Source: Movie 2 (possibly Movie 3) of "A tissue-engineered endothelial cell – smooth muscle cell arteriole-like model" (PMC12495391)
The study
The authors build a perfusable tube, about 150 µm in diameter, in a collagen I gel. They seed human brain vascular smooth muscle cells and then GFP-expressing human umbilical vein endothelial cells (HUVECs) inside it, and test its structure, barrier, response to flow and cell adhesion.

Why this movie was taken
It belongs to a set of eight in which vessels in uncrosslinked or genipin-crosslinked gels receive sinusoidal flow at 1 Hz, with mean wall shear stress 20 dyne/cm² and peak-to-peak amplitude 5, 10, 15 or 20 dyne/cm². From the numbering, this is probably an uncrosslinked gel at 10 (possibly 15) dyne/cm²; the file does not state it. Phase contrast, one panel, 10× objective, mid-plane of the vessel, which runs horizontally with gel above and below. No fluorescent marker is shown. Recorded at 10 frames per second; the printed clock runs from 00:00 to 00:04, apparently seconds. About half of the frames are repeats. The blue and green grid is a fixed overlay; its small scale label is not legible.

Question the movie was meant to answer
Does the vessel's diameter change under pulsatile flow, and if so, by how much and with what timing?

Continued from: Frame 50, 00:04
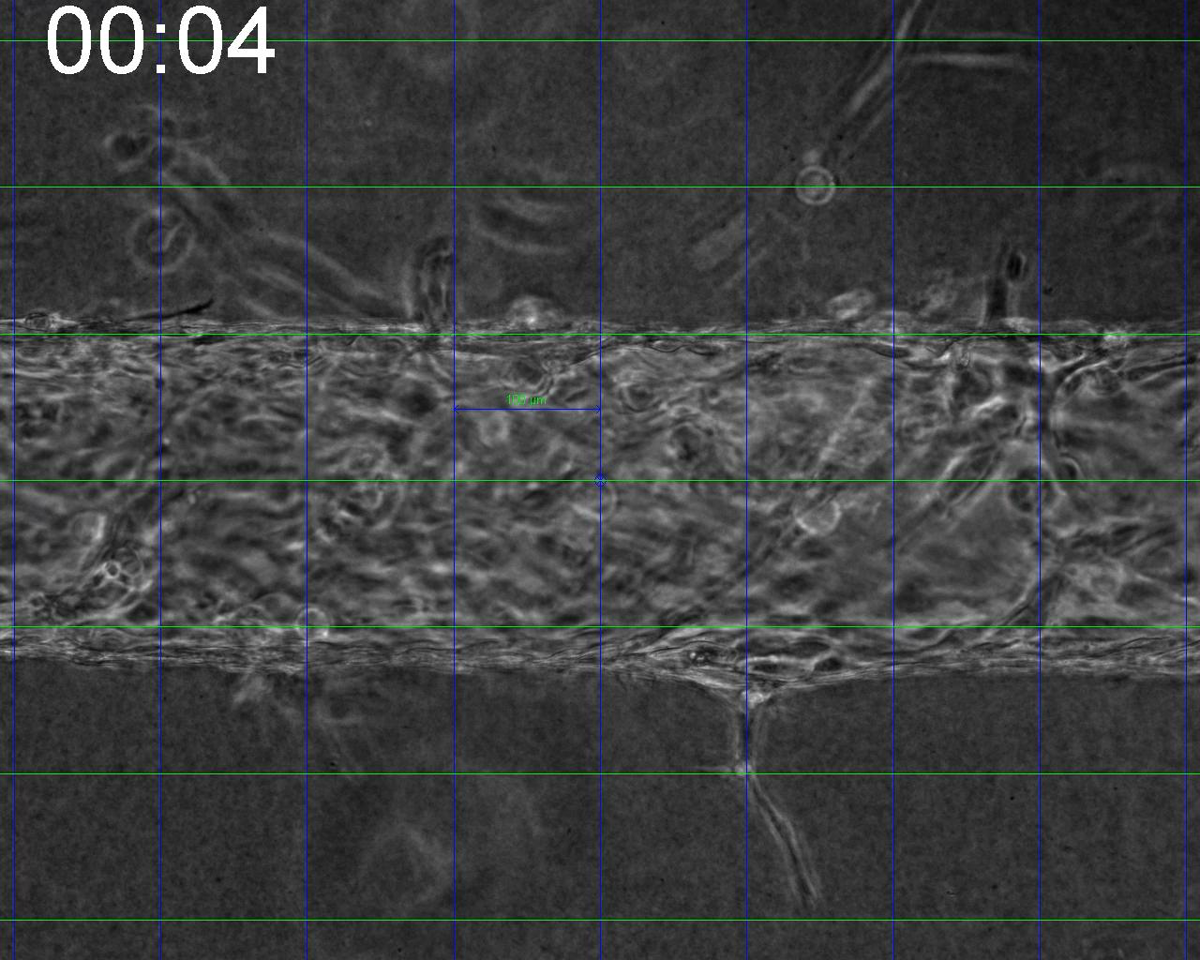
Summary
This engineered arteriole behaves as a soft elastic tube: pulsatile flow probably raises and lowers luminal pressure, which stretches and unloads the cell wall and surrounding collagen. The recording runs to 00:10 and holds ten similar beats, of which the notes follow the first five. The tube starts near a trough and widens by 13–16% on every beat, on average 14%. The trough is brief and can fall between frames, so the beat with the largest value (the second, 16%) probably lies nearest the true excursion. Each recoil brings the diameter back close to the beat's start, with no clear progressive dilation, softening or stiffening over ten seconds.

Gel cells move outward less than the nearest wall, so strain fades into the matrix. The lower wall moves about twice as far as the upper throughout, in step with it. The gels on the two sides move in opposite directions, so uneven compliance explains this better than a sideways slide of the whole gel. Vessel and gel also slide along the axis with each beat. Cells keep their shapes and contacts. Speed and reversibility favour passive loading over muscle contraction; in mouse brain arterioles, direct activation needs about 0.6 s to reach even a quarter of its effect (PMC9481242). Resting tone may still contribute to stiffness.

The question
Largely answered for size, partly for timing. The diameter changes by about 14% from trough to peak, once every 1.00 s. Filling is quick, about 0.37 s, and recoil slower, about 0.63 s, so the response is not a pure sinusoid; a skewed pressure wave or nonlinear gel could explain this. Troughs fall 0.1–0.2 s after each clock change and peaks near the half-second. The same vessel appears in three companion recordings, with excursions of about 7%, 12% and 16.5% in file order. This one fits between the last two, as expected if it is the third amplitude, 15 dyne/cm². In a companion showing a different vessel, probably crosslinked, diameter changes by only about 0.6%. Amplitudes are inferred from file order and crosslinking from the study design. Without a flow or pressure trace, the delay behind flow cannot be measured.

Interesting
1. The lining cells probably experience cyclic stretch as well as shear. At fixed flow, a tube 14% wider has roughly a third lower wall shear, so distension may blunt the imposed shear waveform. The stretch is fairly certain; the blunting depends on phase. Simultaneous flow recording and diameter tracking would test it, and stiffer gels should reduce it.

2. Cells extending from the wall are mechanically tethered to the gel: the lower tent flattens on filling and sharpens on recoil, as its base moves less than the wall beside it. This consistent pattern could concentrate strain at sites of invasion. Cell-type labels, tracer beads and traction mapping, before and after blocking myosin, would separate cell pulling from passive anchoring.

3. The vessel and gel slide axially on each beat about as far as the lower wall moves outward, and this slide trails diameter by about 0.04 s at both peak and trough. Parts of the wall and gel slide by different amounts, and the slide grows with distension across the companion recordings, so rigid device movement alone is unlikely. A steady end-to-end axial strain is not clear. Beads in the gel and marks on the device, with pressure pulsed without net flow, would separate pressure, drag and mounting effects.

